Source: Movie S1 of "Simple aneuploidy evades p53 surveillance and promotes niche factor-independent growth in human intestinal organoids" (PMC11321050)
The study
The authors grow colon organoids (colonoids) from non-transformed human colon mucosa, use drugs such as the MPS1 inhibitor reversine to disturb chromosome segregation, and study what happens to the cells.

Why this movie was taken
It is a representative example of single-cell tracking. Colonoids express H2B-Dendra2, a chromatin label that laser light at 405 nm converts from green to red. A cell is filmed through a division (title card "Mitosis 0"), one daughter nucleus is photoconverted, and that cell is filmed again in a second session starting 12 h after Mitosis 0, zoomed in on it. Green: non-photoconverted H2B-Dendra2; magenta: photoconverted H2B-Dendra2. The late frames have three panels: green, magenta, merge. Confocal; intervals 3 min 18 s in the first part, 5 min in the second (caption). The clock appears to be h:min:s; scale bar 10 µm. These experiments used 0.5 µM reversine or 0.05% DMSO; which applies here is not stated.

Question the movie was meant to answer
How do the chromosomes segregate in the first division, and what does the marked daughter cell do afterwards?

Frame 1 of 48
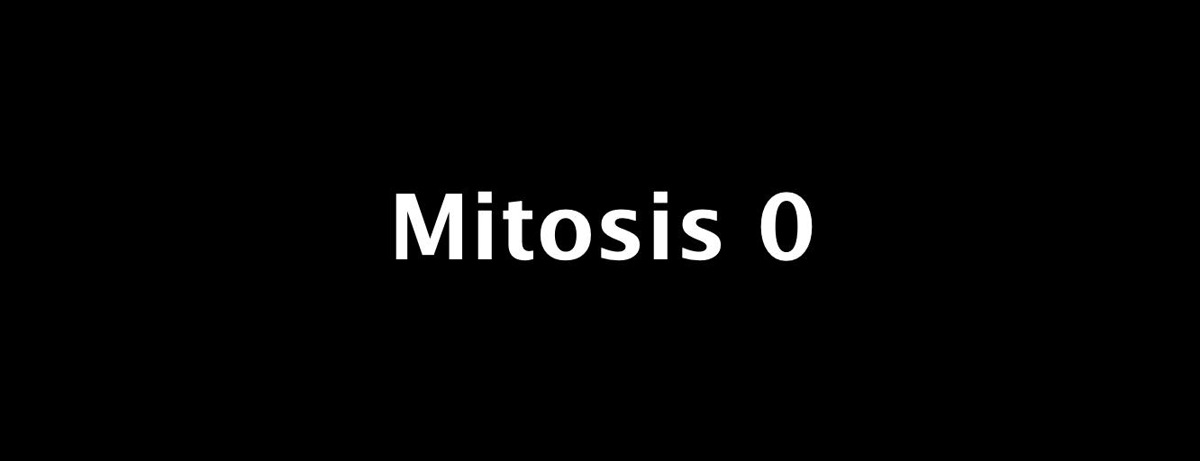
The system is the epithelium of a human colon organoid: non-transformed stem and progenitor cells that form a polarised layer around a lumen and keep dividing in culture. Each cell carries H2B-Dendra2, a histone fusion built into nucleosomes, so its chromatin can be followed through condensation, alignment and separation. In a normal division, spindle microtubules attach to kinetochores, and MPS1 kinase at unattached kinetochores keeps the checkpoint active, holding back the anaphase-promoting complex until all chromosomes are attached. MPS1 also helps correct faulty attachments. Reversine blocks it, and in other cells this lets anaphase begin early, with misaligned or lagging chromosomes and aneuploid daughters. Whether this cell received reversine or only DMSO is not stated, so its segregation has to be judged from the chromatin itself.

The experiment asks how faithfully one mother cell divides and then what becomes of a chosen daughter. Converting that daughter's Dendra2 with 405 nm light gives its existing histones a heritable mark, which should persist for hours and be shared between its own daughters if it divides.

No cell is visible yet: the card "Mitosis 0" only names the reference division, so the mother cell's mitotic stage and chromosome alignment remain unknown.

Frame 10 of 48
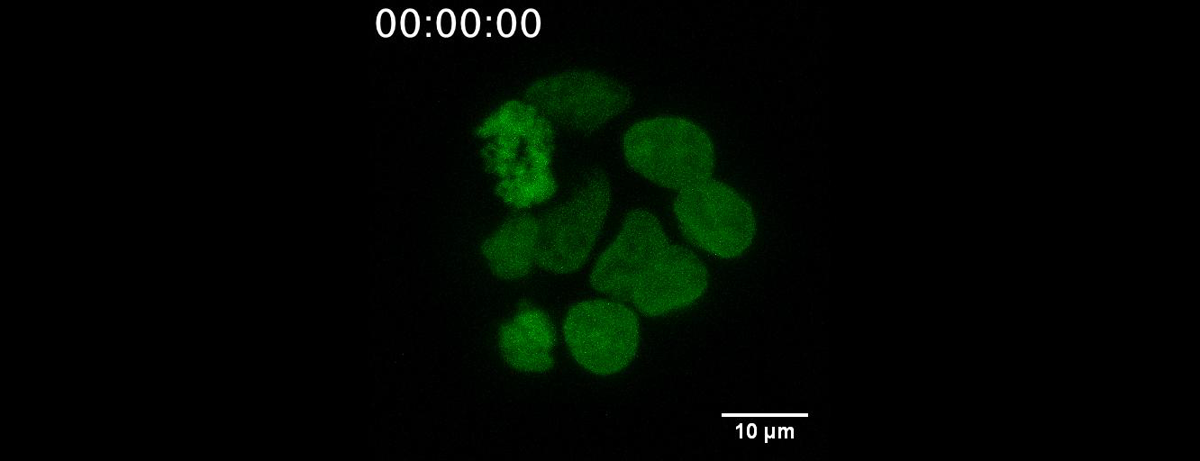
The mother cell has entered mitosis and is probably in prometaphase. Its H2B-Dendra2 chromatin has condensed into bright, knobbly clumps with chromosome-free gaps between them, and the mass, about 8 by 13 µm, has a ragged edge, so the nuclear envelope has probably broken down. The chromosomes lie around narrow clear gaps rather than in a tight plate. In other human cells an early prometaphase rosette forms while kinetochores are still mostly held by the sides of microtubules, before end-on bi-orientation [PMC5832872]. Many kinetochores may therefore still lack correct attachments, the stage when MPS1 activity matters most. The elongated outline would also fit a later, loosely congressed plate or a plate seen at a tilt. Envelope breakdown came before filming, so how far prometaphase has advanced is unknown, and incomplete alignment here does not reveal whether reversine is present.

Most neighbours are in interphase, with smooth, dimmer nuclei and dispersed chromatin. One other cell has small, bright, lumpy chromatin; it could be mitotic, newly divided or dying, and one time point cannot distinguish these. No segregation has occurred yet in the presumed tracked cell.

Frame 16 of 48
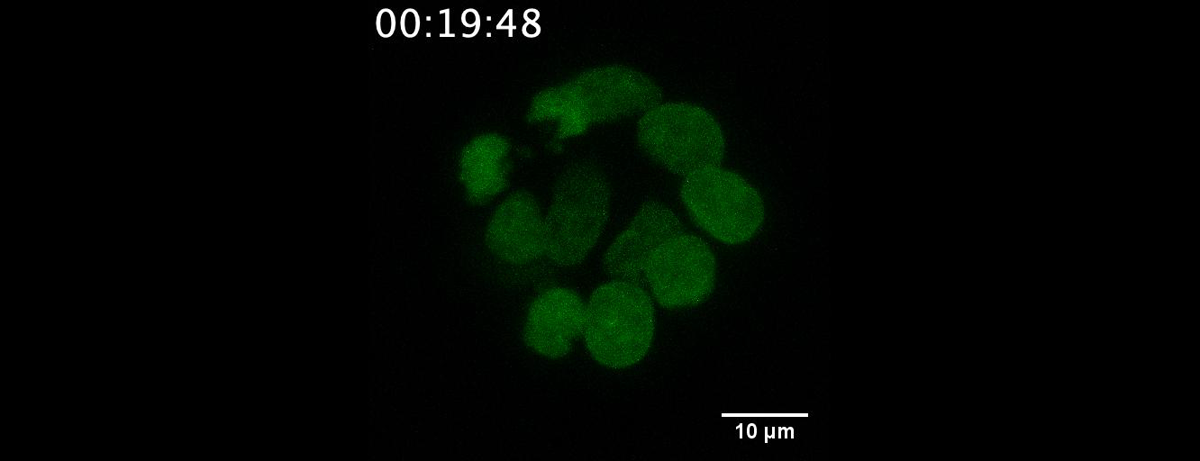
The mother cell has separated its chromosomes, but not cleanly. At 3:18 its H2B-Dendra2 chromatin was a broad mass, about 9 by 11 µm, whose streaks already ran along the axis on which the sets would part; by 6:36 two sets lay about 12 µm apart, with three chromatin strands trailing into the gap, two from one set and one from the other. The streaks may be chromosome arms strung along the spindle as anaphase began, so onset was probably around 3:18 or soon after. No compact metaphase plate appeared, although a tilted view or brief alignment could hide one.

Most trailing arms joined the main masses by 9:54, but small chromatin pieces still lie between the daughters at 19:48. They are probably lagging chromosomes or fragments, which could form micronuclei. Partial MPS1 inhibition leaves a few lagging chromosomes in nearly every anaphase of another non-transformed human line [PMC9300461]; that fits this division but does not prove reversine was used, since errors also occur spontaneously. The sets stop separating, then dim and broaden as in telophase decondensation.

The other lumpy nucleus has smoothed and enlarged slightly, though it keeps a notch, favouring recent mitotic exit over death.

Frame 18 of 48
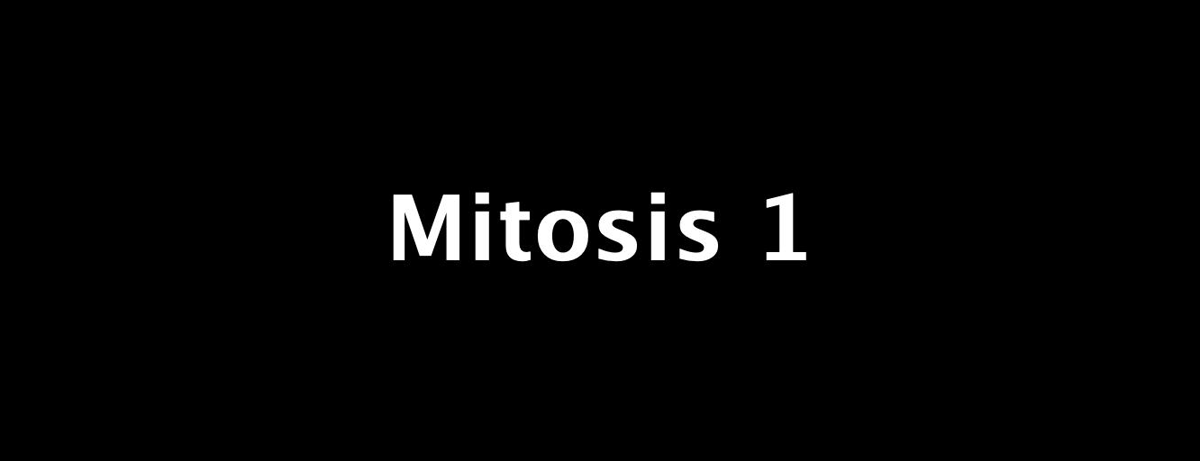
The daughters are finishing mitotic exit, but the chromatin lost from the main sets has not been recovered. By 23:06 both daughter nuclei are slightly smoother and dimmer as their chromosomes decondense, while small H2B-Dendra2 pieces still lie in the gap, now on both sides of it. A faint piece sits close against the freestanding daughter and a brighter one close to the daughter that overlaps a neighbouring nucleus, so either or both cells could inherit stray chromatin. Pieces left outside this late probably become micronuclei: in other cells, stranded chromosomes get their own, often fragile, envelope. Without an envelope marker or chromosome counts, neither micronuclei nor aneuploidy is proven.

The first session ends here, before photoconversion is shown, so the marked daughter is not yet identified. The card "Mitosis 1" implies that it divides again, but no second division has been seen. That would be informative: after reversine-induced missegregation in non-transformed RPE-1 cells, some aneuploid cells keep cycling while others arrest with raised p53-related gene expression [PMC10008630], so re-entry would mean these errors did not block the next cycle. The intervening hours remain unobserved.

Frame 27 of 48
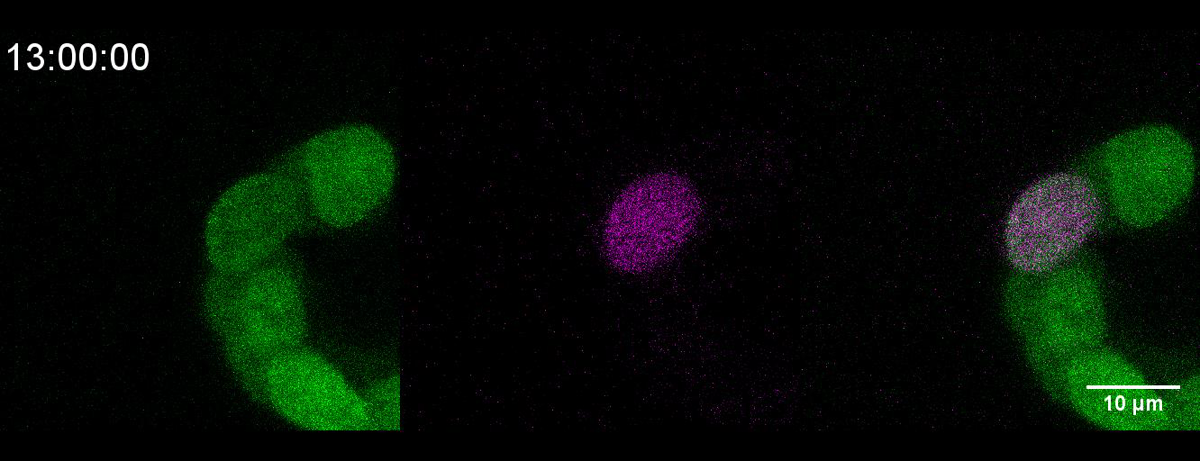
The marked daughter is alive and in interphase 13 h after its mother's division. Its H2B-Dendra2 chromatin has decondensed into a smooth, oval nucleus of about 9 by 11 µm, still within the curved epithelial layer beside similar interphase neighbours. Missegregation in the mother has therefore not killed or expelled this daughter, though whether it is in G1, S or G2 cannot be read from chromatin texture.

Converted histone is clearly confined to this one nucleus, so the lineage mark has held and no second marked nucleus in view suggests division since conversion. The nucleus also contains unconverted H2B-Dendra2, dimmer than in most neighbours, from incomplete conversion, new histone synthesis, or both.

No separate marked micronucleus is visible. The stray chromatin may have gone to the sister, rejoined this nucleus, lie out of focus, or have escaped conversion. Aneuploidy remains unresolved, and the division implied by "Mitosis 1" has not visibly begun.

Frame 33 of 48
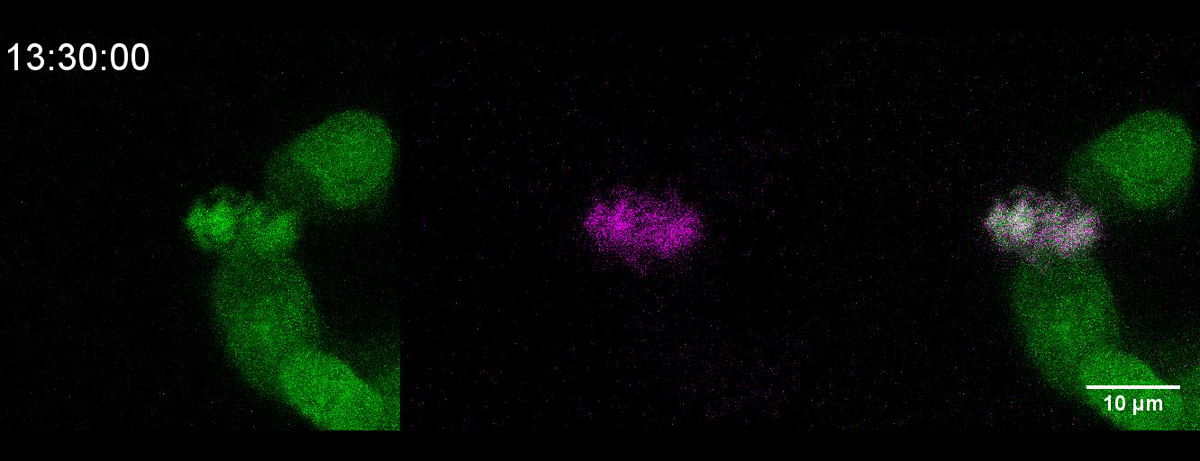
The marked daughter has entered mitosis about 13 h after its mother divided, so any errors in that division did not stop it passing through interphase and re-entering mitosis. Its nucleus keeps a smooth outline until about 13:15, but the chromatin inside gradually turns grainier between 13:00 and 13:15 while neighbours stay unchanged, which is probably prophase condensation starting. Change then becomes rapid. By 13:20 the chromatin is knobbly and indented on one side, perhaps where centrosomes and their microtubules press in. By 13:25 the smooth nuclear border is gone and the chromosomes form a ragged clump, so envelope breakdown probably fell around 13:15–13:25. Converted and unconverted H2B-Dendra2 condense together, confirming that this is the tracked cell.

At 13:30 the chromatin has drawn into a ragged band, about 12 by 5 µm, running from the organoid's outside toward the lumen, with two denser lobes. It is most simply an uneven, still-congressing plate, whose spindle would lie within the epithelial plane. No separation is visible, so segregation cannot be judged.

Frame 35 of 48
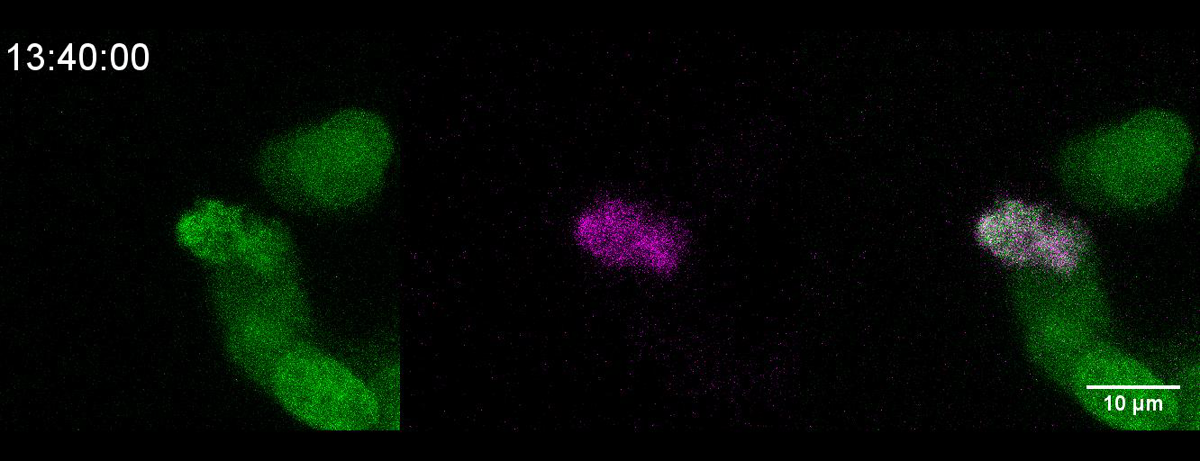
The marked cell has gathered its chromosomes into a metaphase plate. The ragged clump of 13:30 tightens by 13:35 into a straight bar, about 12–13 µm long and 4–5 µm thick, with both H2B-Dendra2 forms overlapping. Spindle microtubules and kinetochore motors have probably brought most chromosomes to the spindle equator within 10–20 min of envelope breakdown. The mother's chromatin was never seen this compact before it separated. With the plate seen edge-on, the spindle should lie within the epithelial plane, which would keep both daughters in the layer.

No chromosome clearly sits away from the plate, though one optical plane could miss some, and alignment does not prove correct attachment or a normal chromosome number.

By 13:40 the chromatin has turned by about 15° and thickened to about 6 µm, with a less sharp outline. The spindle is probably rocking or tilting through the focal plane; very early anaphase is also possible, but no gap separates two sets yet.

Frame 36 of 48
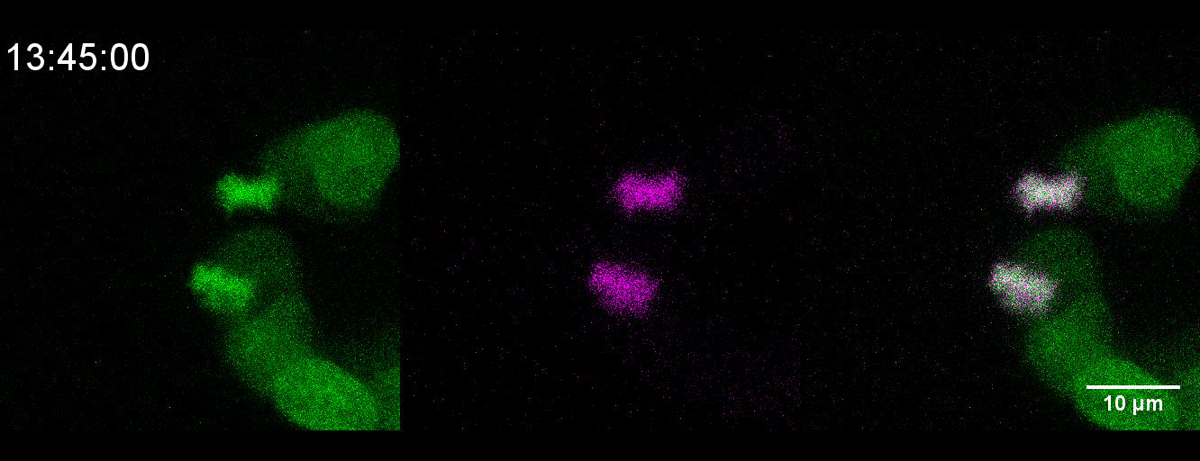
The marked cell has gone through anaphase, and at this resolution the chromosomes have separated cleanly. Once APC/C triggers cyclin B and securin destruction, separase cuts cohesin, and shortening kinetochore fibres plus spindle elongation probably pull the sisters apart. Between 13:40 and 13:45 the single plate becomes two compact bars, each about 7 µm long, with centres about 10 µm apart. That is fast, so the thickening at 13:40 was probably anaphase beginning or about to begin, rather than just spindle rocking.

Both sets carry converted and unconverted H2B-Dendra2, so both are progeny of the tracked cell. They part along the epithelial layer, each beside a neighbour, as the edge-on plate predicted.

Unlike the mother's division, no trailing strands or stray pieces lie in the gap, although faint or out-of-focus chromatin could be missed. Similar-looking sets do not prove equal chromosome numbers, because a whole chromosome can missegregate without lagging. Anaphase came roughly 15–30 min after envelope breakdown, which alone does not reveal the treatment.

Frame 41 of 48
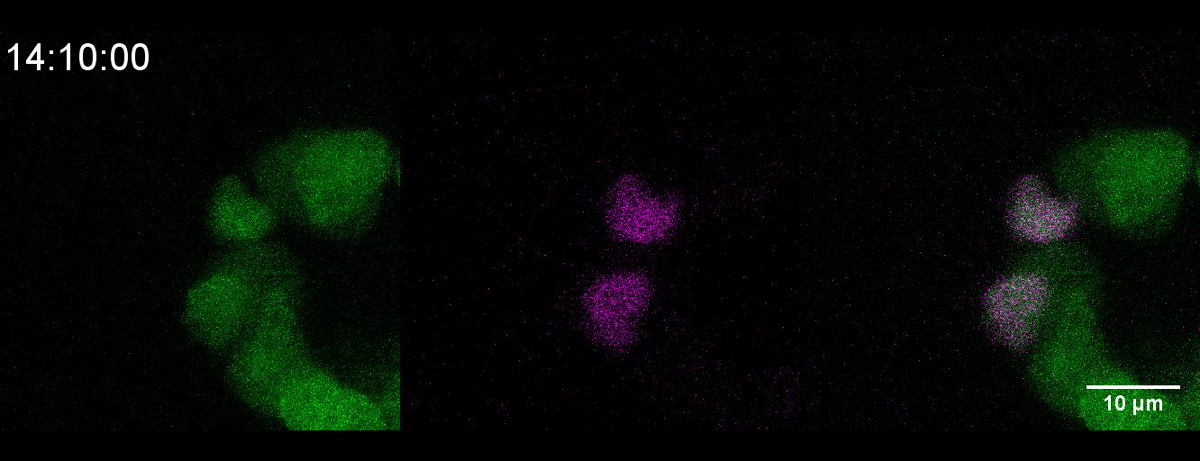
The two daughters are leaving mitosis and rebuilding interphase nuclei. With cyclin B destroyed, falling CDK1 activity and phosphatases probably let chromatin decondense and envelopes reform; neither the envelope nor the cleavage furrow is labelled, so cytokinesis is only inferred.

By 13:50 one chromosome set has bent into a U opening away from its sister. This is probably telophase chromatin wrapping around its spindle pole, with the notch marking the centrosome side. The other set lengthens into a wedge, also away from its sister, perhaps the same shape seen tilted. Poleward separation was over by 13:45, and the sets then draw back together: their centres go from about 10.5 µm apart to 8 µm at 13:55, leaving under 3 µm between them, before returning to about 10 µm by 14:10. The spindle may be disassembling as the daughters settle into the layer, though a tilt of the division axis could also shorten the distance. From 13:45 to 14:10 each chromatin area grows from about 20 to 32 µm², smooth and dim in both H2B-Dendra2 forms. Total converted signal stays nearly constant, so the dimming is mainly chromatin spreading out, not bleaching. The notch becomes shallower.

No bridge or stray piece appears between them, and no micronucleus is evident, strengthening the view that this division was cleaner than the mother's. The notch alone is not evidence of missegregation, and chromosome numbers remain unknown.

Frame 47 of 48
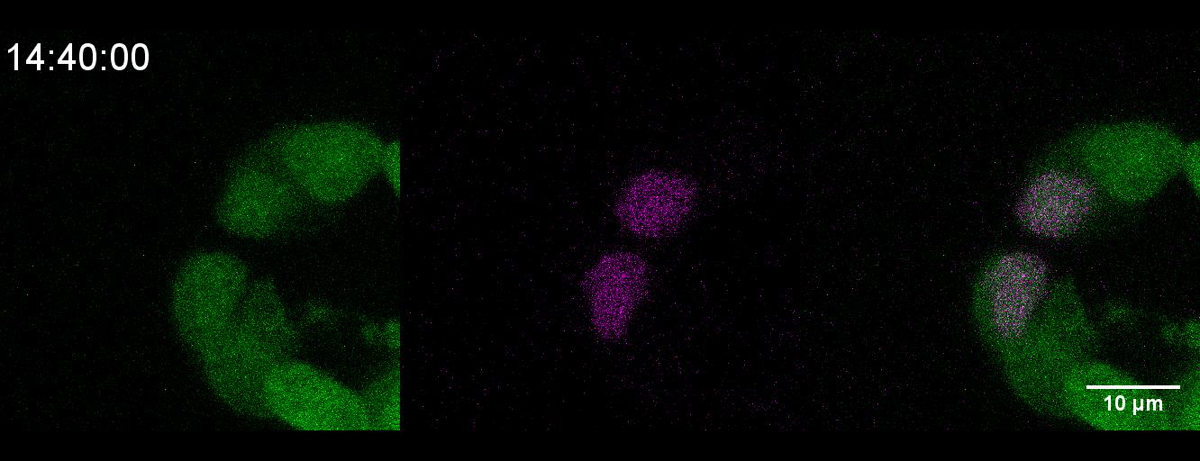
Both daughters have returned to interphase, about 55 min after anaphase. The notch in the U-shaped nucleus fills in between 14:10 and 14:20, leaving a smooth oval about 7–8 µm across. This supports reading it as telophase chromatin around a spindle pole, which rounds out as the nucleus imports protein and expands.

Its sister is rounded by 14:20, then narrows into a teardrop about 6 by 9 µm while unconverted signal from a presumed neighbour becomes prominent on its outer side. Crowding may be squeezing this soft young nucleus as cells repack after division, but a tilt or focal shift could also change its outline. The nuclei stay about 10–11 µm apart, and both retain converted H2B-Dendra2.

No marked micronucleus or bridge is evident, and neither daughter shows death or extrusion. The tracked cell therefore survived its mother's faulty division and produced two progeny without visible errors, although aneuploidy and their later fate remain unknown.

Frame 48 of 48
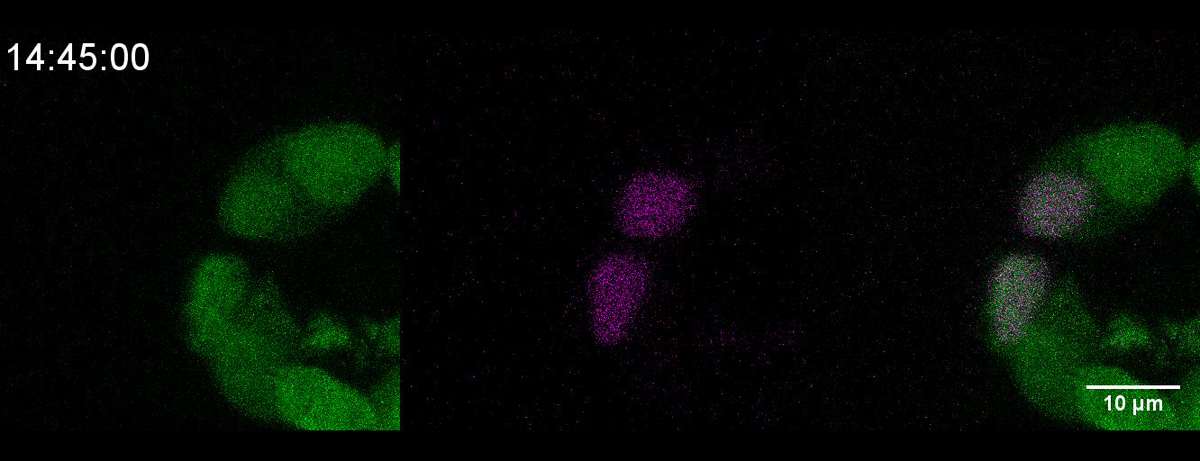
Both daughters remain in interphase an hour after anaphase, and nothing in the last five minutes suggests that either is failing. One nucleus is still a smooth oval. Its sister keeps its teardrop shape, about 5–6 by 10 µm, even as the unconverted H2B-Dendra2 signal on its outer side recedes. That neighbour has probably slipped out of the optical plane, or moved slightly, so the case for it squeezing the young nucleus is weaker. Fragments in the lumen brighten at the same time, which favours a small focal shift. They are probably debris from shed cells; their converted-channel signal is only faint and could be bleed-through or autofluorescence, so they are not evidently from this lineage.

The movie therefore shows a mother dividing with trailing and stray chromatin, and a marked daughter that nonetheless cycled again and divided without visible errors. It does not show which daughter inherited the stray pieces, whether this lineage is aneuploid, or whether reversine was present. One tracked cell shows that re-entry is possible, not how often it happens.

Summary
The colonoid is a polarised epithelium of dividing human colon cells. H2B-Dendra2 shows their chromatin, and photoconversion marks one daughter for later recognition. In the first division, a broad chromosome mass at 3:18 min, streaked along the future division axis, became two sets by 6:36, with strands trailing between them. Most strands joined the main sets by 9:54, but small pieces remained in the gap at 19:48 and 23:06, at least one beside each daughter, while the daughters decondensed.

About 13 h later the marked daughter was a smooth interphase nucleus within the epithelium. Its chromatin turned gradually grainier up to 13:15 h and condensed strongly around 13:15–13:25, probably with envelope breakdown, and spindle forces presumably gathered the chromosomes into a plate by 13:35. The sets were apart by 13:45, about 10.5 µm along the epithelial layer and without visible strands. They drew back to about 8 µm by 13:55, then returned to about 10 µm by 14:10. Each chromatin area roughly doubled between 13:45 and 14:45 while its converted histone signal stayed nearly constant. Both nuclei were in interphase by about 14:40 and showed no sign of death or extrusion at 14:45.

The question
The movie answers this partly. The first division is visibly faulty: frames 10–17 show an untidy chromosome mass, trailing strands and stray pieces between the daughters. The marked daughter's later behaviour is clear: it survives (frame 27), enters mitosis (frames 30–33), aligns its chromosomes (frame 34), separates them without visible errors (frame 36) and forms two interphase nuclei (frames 41–48). Missegregation in its mother therefore did not block its next cycle. Unresolved are which daughter took the stray chromatin, whether the marked cell was aneuploid, and whether reversine caused the errors. The hours between sessions and photoconversion itself are not shown, and this is one cell.

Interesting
First, no marked micronucleus is seen in the daughter, although stray chromatin lay beside both daughters after the first division. It may have gone to the sister, rejoined a nucleus, or escaped conversion or focus. Confidence is low. Tracking both sisters in full z-stacks with an envelope marker, then sequencing single cells, would test this.

Second, about 13.6 h separate the two anaphases, and the second came roughly 15–30 min after probable envelope breakdown. The cycle timing is fairly certain; its meaning is not. In RPE-1 cells made aneuploid with reversine, some keep cycling and others arrest [PMC10008630]. Here the error may have failed to engage p53, or mitosis may be shortened by MPS1 inhibition. Matched DMSO and reversine lineages with a p21 reporter could distinguish these.

Third, the sister chromatin sets draw back toward each other by about 2.5 µm within 10 min of separating, and one young nucleus passes from a U shape to an oval while the other becomes a teardrop. The approach may reflect spindle disassembly and daughters settling into the layer, or a tilt. The U probably surrounds a spindle pole; crowding or tilt may shape the sister. Confidence is moderate for the U, low for the cause of the approach and the teardrop. Centrosome, lamin, tubulin and membrane markers in three dimensions would test all three.

